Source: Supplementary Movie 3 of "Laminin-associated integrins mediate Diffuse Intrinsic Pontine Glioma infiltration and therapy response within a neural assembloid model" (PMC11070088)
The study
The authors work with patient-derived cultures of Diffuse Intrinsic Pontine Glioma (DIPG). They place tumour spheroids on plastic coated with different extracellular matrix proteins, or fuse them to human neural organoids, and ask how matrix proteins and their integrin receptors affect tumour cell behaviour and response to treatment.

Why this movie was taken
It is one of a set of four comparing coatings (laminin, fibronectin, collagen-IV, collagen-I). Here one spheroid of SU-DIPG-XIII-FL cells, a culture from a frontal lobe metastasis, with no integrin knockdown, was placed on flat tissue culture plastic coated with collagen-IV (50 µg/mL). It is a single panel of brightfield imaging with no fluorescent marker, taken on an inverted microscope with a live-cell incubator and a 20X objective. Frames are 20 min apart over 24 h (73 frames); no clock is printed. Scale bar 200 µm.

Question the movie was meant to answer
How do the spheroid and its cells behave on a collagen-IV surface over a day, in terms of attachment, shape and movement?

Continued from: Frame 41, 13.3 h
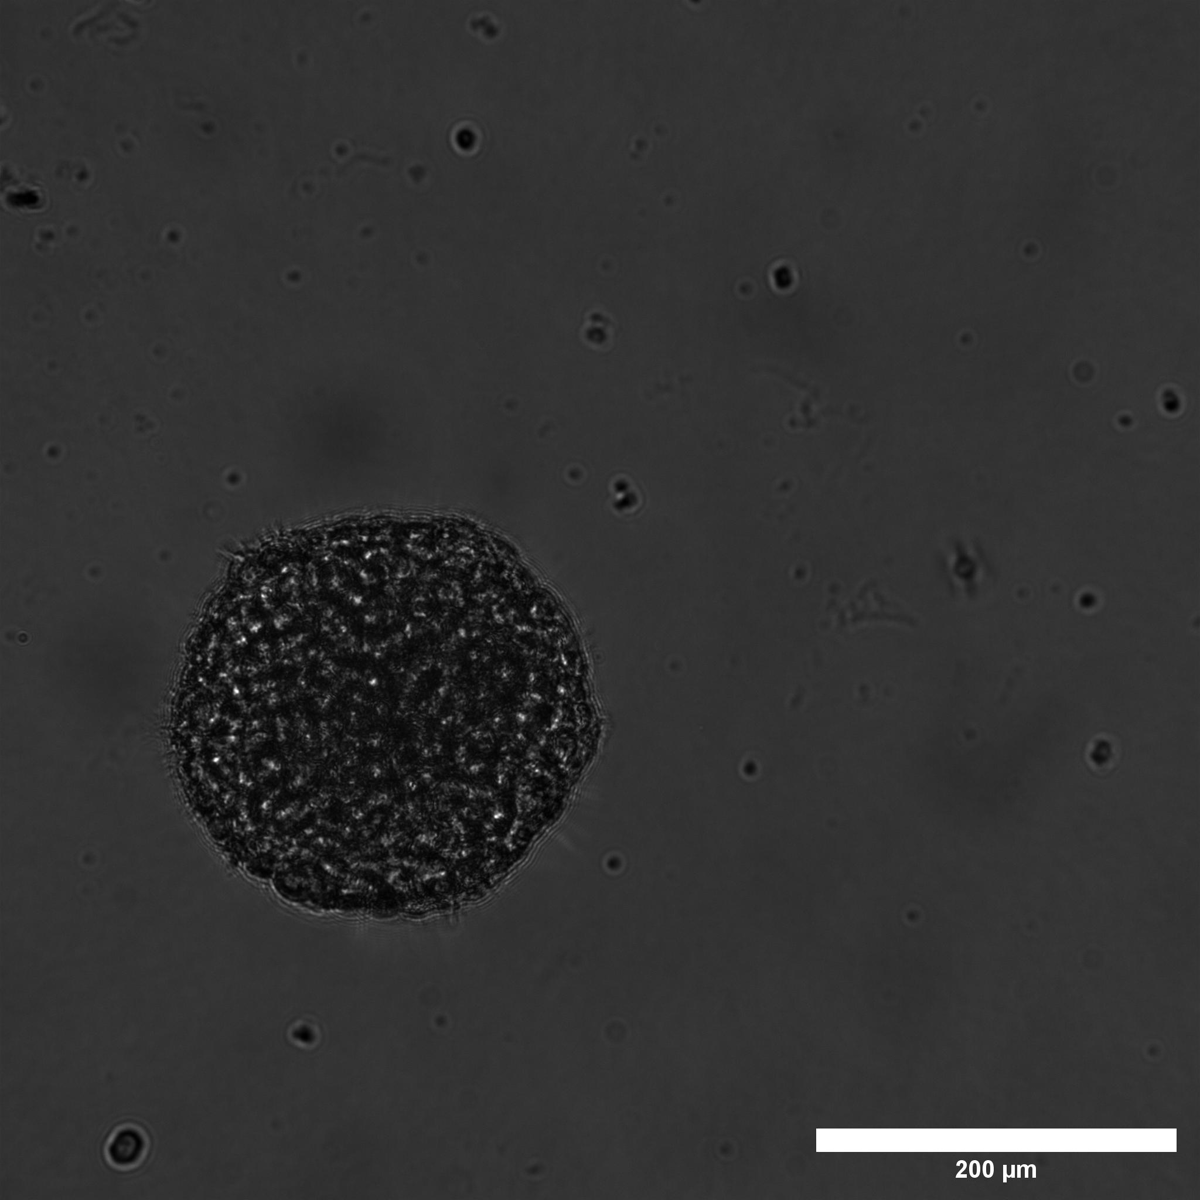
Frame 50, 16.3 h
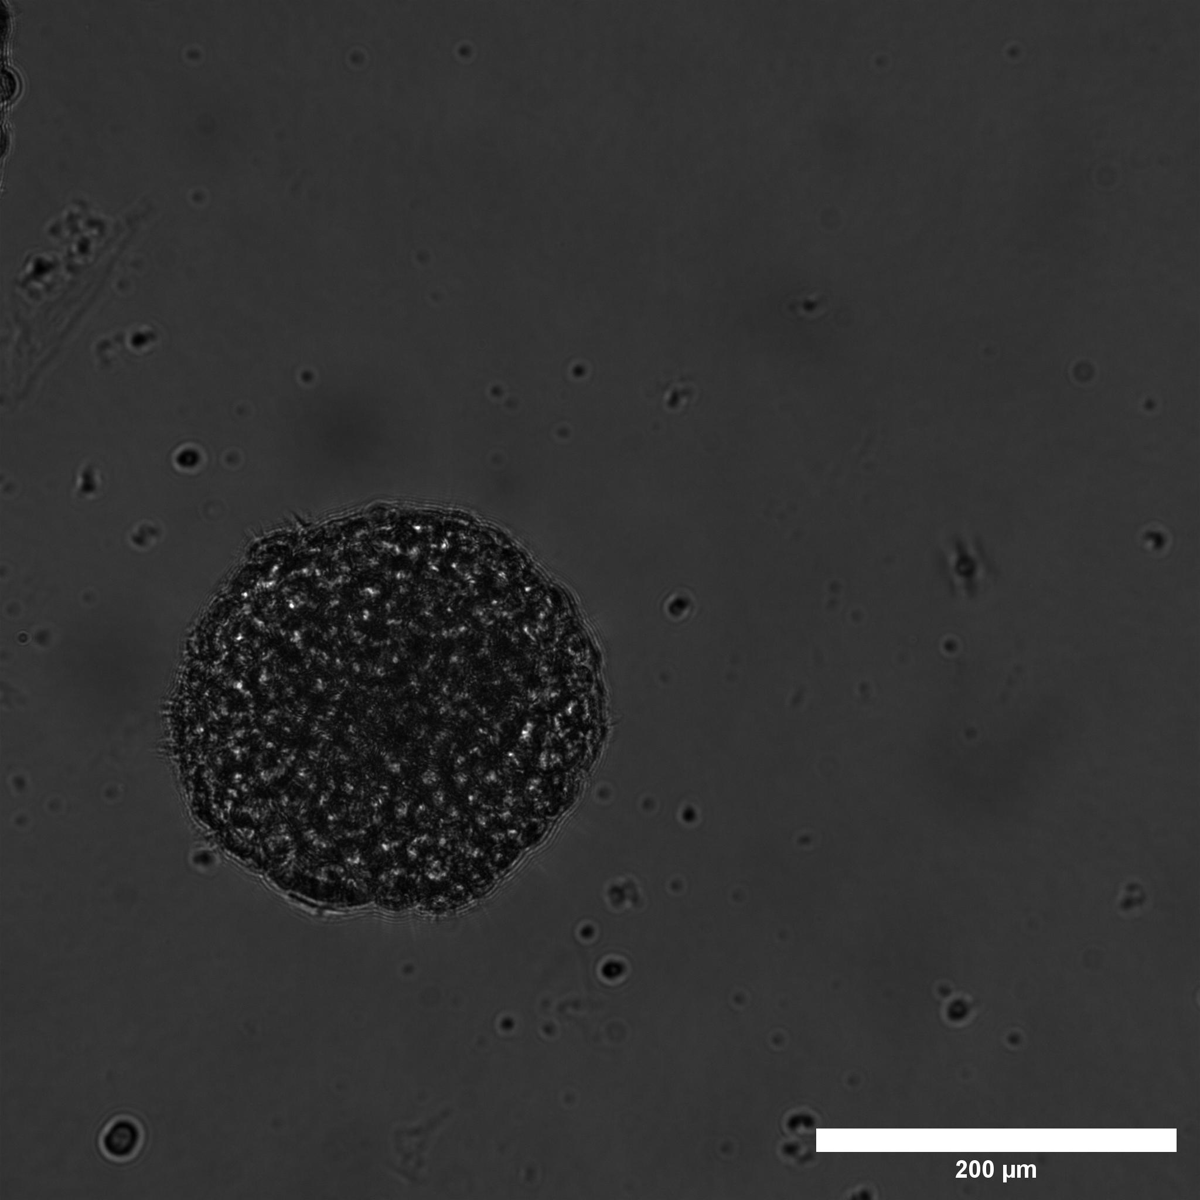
The spheroid still coheres rather than spreads, while resisting drift that carries its surroundings past it. It shifted only about 3 µm net in three hours, its earlier creep turning back after about 14 h, against the prevailing drift, while several loose bodies travelled in one general direction, one of them by about 230 µm. Some attachment probably holds it, but weight or nonspecific sticking could contribute. It remains about 240 by 230 µm, without a leading edge. The facet corner shifted by several degrees while the opposite rim bulge barely did, and a notch became clearer on the lower rim; surface-cell rearrangement fits better than rigid turning.

The thin, angular body passed the spheroid at over 100 µm/h, on nearly the same heading as the loose bodies, and left the field. Flow carried it, so it says nothing about whether cells can use this coating.

A long, flat strand with a clump of bodies entered from outside at about 14.3 h. Strand and clump slid and turned together as one piece, then nearly halted by 16.3 h, which fits drifting material better than a spread cell. A dense aggregate then appeared at the field edge; neither came from this spheroid.

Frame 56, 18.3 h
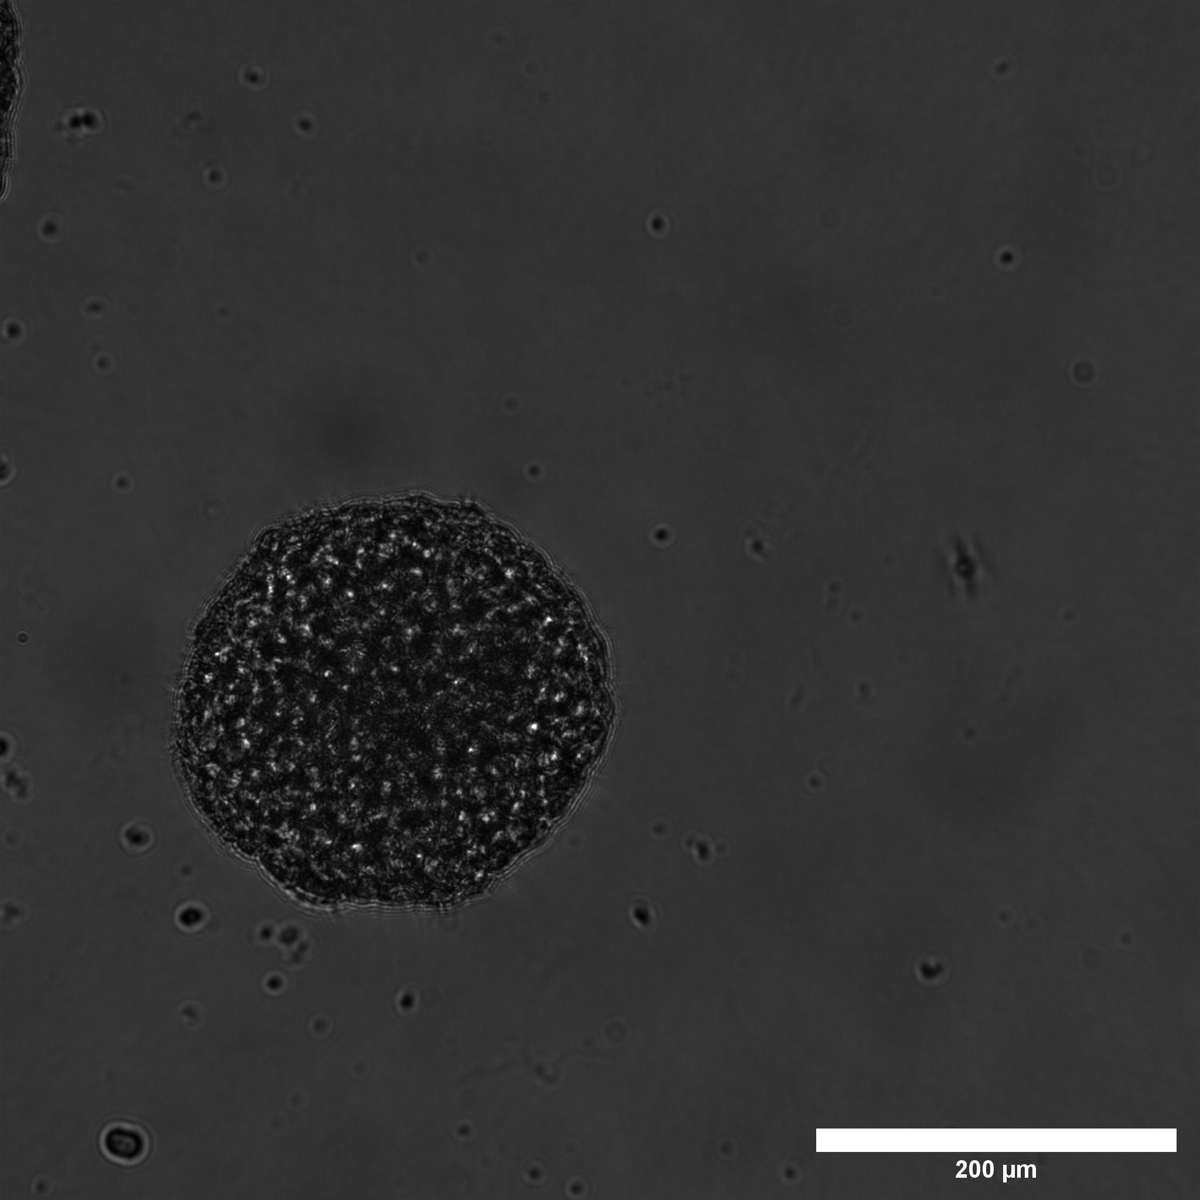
The spheroid keeps its cohesion and its partial hold on collagen-IV. It crept only about 5 µm in two hours, while a loose body beneath it in the field travelled about 240 µm, slowly at first, then at 50–65 µm per 20 minutes. That body's path curved part-way around the spheroid, so circulating medium probably drives the drift, which would also explain the conflicting directions seen earlier. Resistance to this flow fits weak integrin attachment, but weight and nonspecific sticking still could account for it.

The ball remains about 242 by 230 µm, with no leading edge or escaping cells. Its bulge toward open plastic became more pointed, most clearly at 17.7–18.0 h, then subsided, and the lower notch largely filled in. Actomyosin tension and surface-cell rearrangement probably reshape the rim without starting outgrowth, though slight tilt may contribute.

The long, flat strand and its clump drifted out of the field by about 17.3–17.7 h, so neither was firmly attached. The dense aggregate at the field edge has a scalloped rim like this spheroid's and may be another one.

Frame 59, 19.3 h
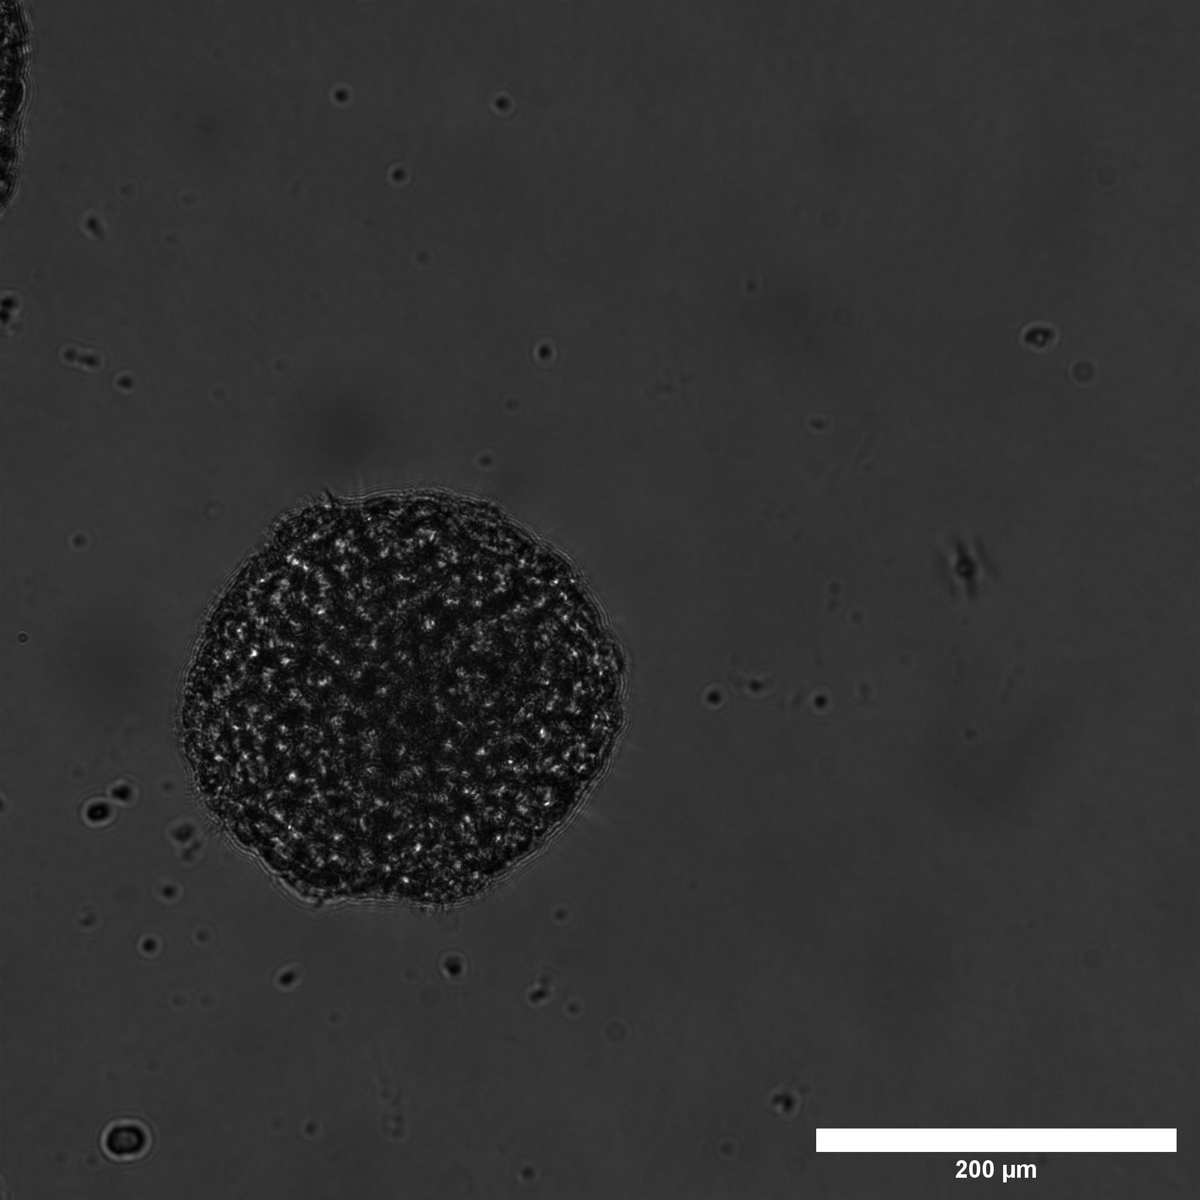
The spheroid still holds together on collagen-IV without spreading. Its centre crept only about 5 µm in the hour, mostly in the last 20 minutes, away from the neighbouring aggregate, while its profile stayed compact at about 245 by 233 µm. The neighbour's edge advanced a few micrometres in the same direction as fixed marks stayed put, so a shared passive push may explain both better than traction by this ball. Loose bodies below it travelled roughly 110 µm in largely the opposite direction, so the flow is uneven and some attachment, weight or nonspecific sticking must be resisting it.

Most of the change is in the surface cells: the bulge toward open plastic sharpened into a corner, part of the upper rim flattened, and the lower rim became indented. Cortical tension and cell rearrangement probably drive this, though tilt could contribute. A tiny spike, several micrometres long, appeared on the upper rim at 19.3 h. It could be a brief protrusion or stuck debris; one frame does not show outgrowth.

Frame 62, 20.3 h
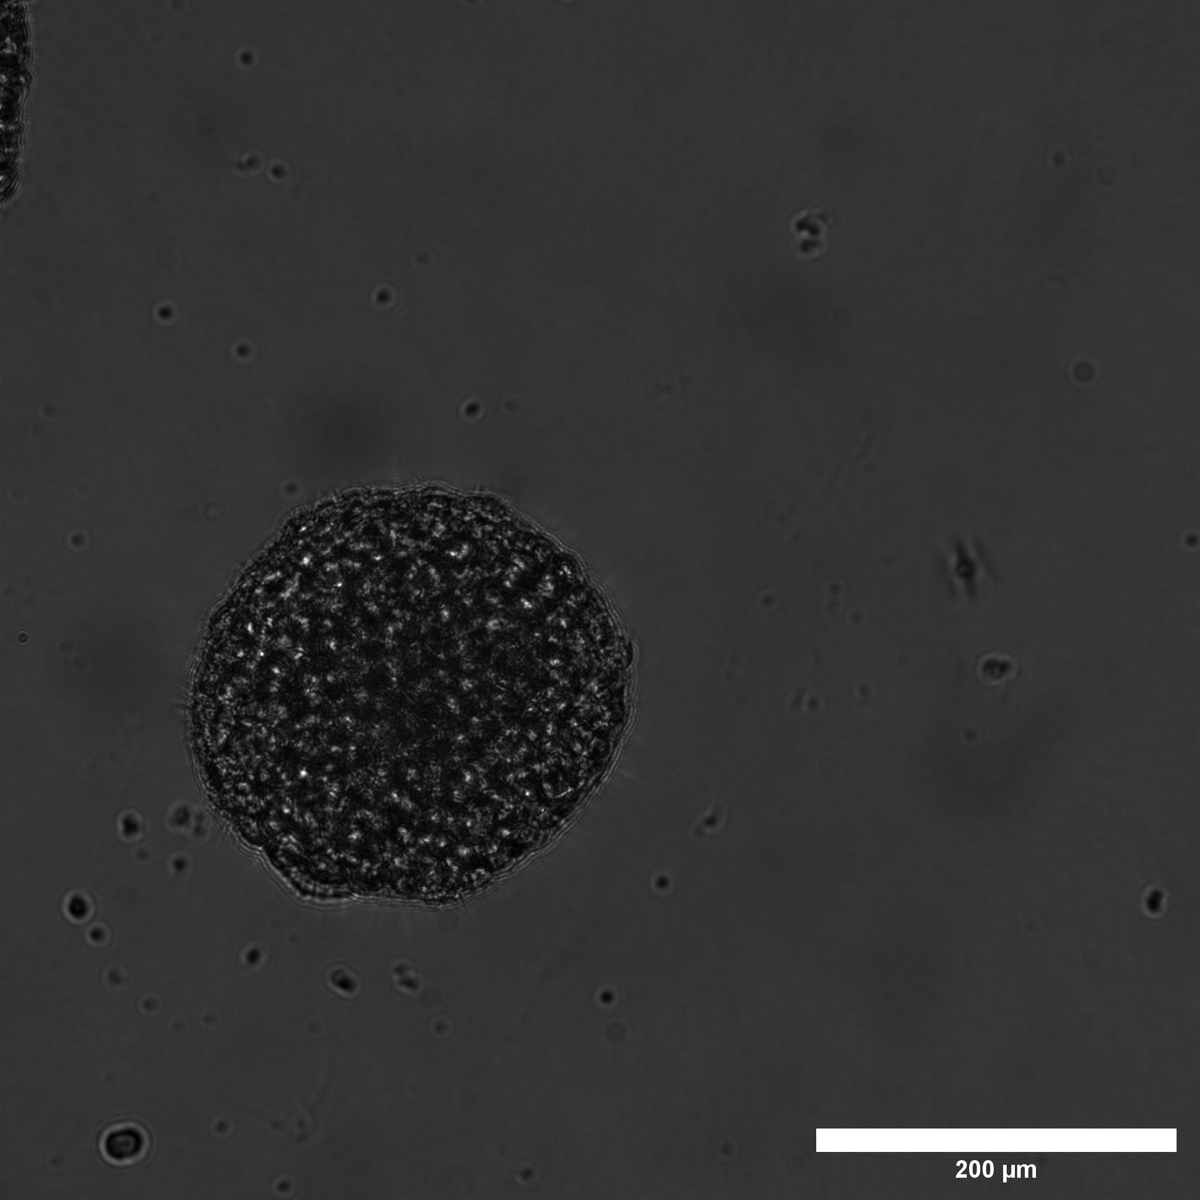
The spheroid keeps its cohesion and partial hold on collagen-IV. It crept only about 5 µm, mainly toward open plastic, and stays about 245 by 232 µm with no leading edge or escaping cells. Most loose bodies drifted in broadly the opposite sense, one travelling some 185 µm at a steady 60 µm or so per 20 minutes. Simple dragging by that flow therefore does not explain the creep. Weak integrin attachment with slow cell shifts beneath the ball is possible, but so are uneven flow or a slight roll.

The spike seen at 19.3 h was no longer clear by 19.7 h and is absent now, so it did not start an outgrowth; a retracted protrusion or passing debris would both fit.

Surface cells keep rearranging. At the lower rim, a notch deepened beside a lobe roughly 50 µm long, clearest from 20.0 h, while the corner toward open plastic became a small rounded bump, perhaps one cell. Local differences in cortical tension and adhesion probably shape both, though tilt could contribute.

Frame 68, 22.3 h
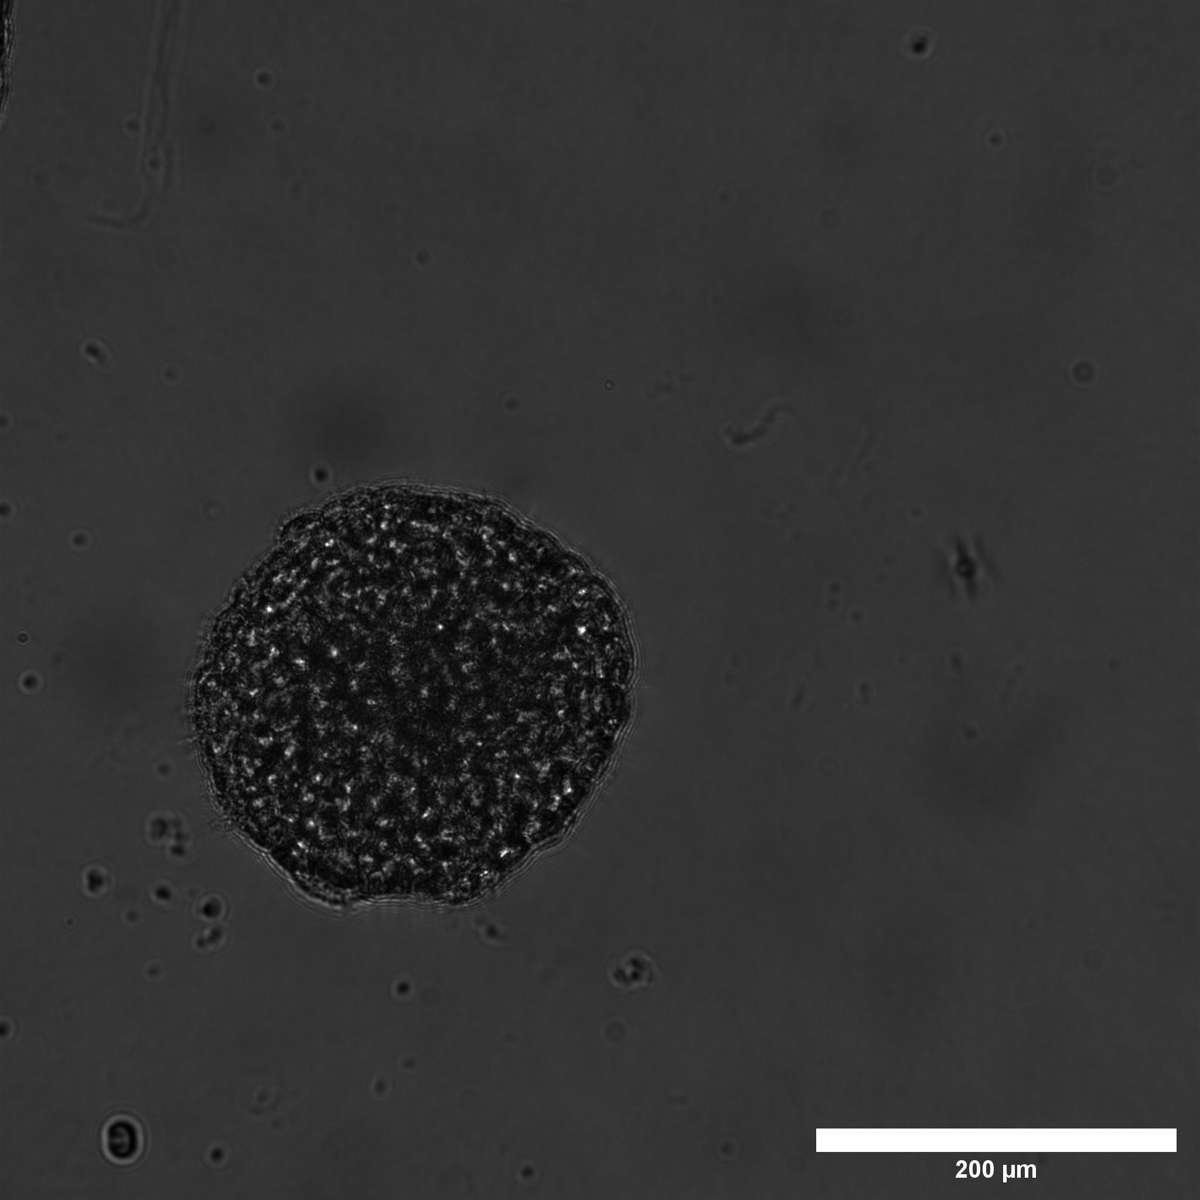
The spheroid keeps its cohesion and now holds its place on collagen-IV better than at any time since 11.0 h. Its centre shifted only a micrometre or two in two hours, while a loose clump passed it on the open-plastic side, travelling about 420 µm at roughly 60–90 µm per 20 minutes and curving in below it. Weak integrin attachment would explain this, although weight or nonspecific sticking still could. The neighbouring aggregate withdrew about 10 µm without this ball following, so the shared push suggested at 19.3 h did not continue.

Surface cells keep remodelling a rim that stays about 245 by 236 µm. The small bump toward open plastic sank in, the lower lobe persisted, and a shoulder emerged on the upper rim from about 21.3 h, probably through local cortical tension, with tilt possible. No cells spread or escaped.

A thin, angular object crossed at about 90 µm per 20 minutes, and a long strand appeared near the neighbour within 40 minutes; both look carried in rather than grown here.

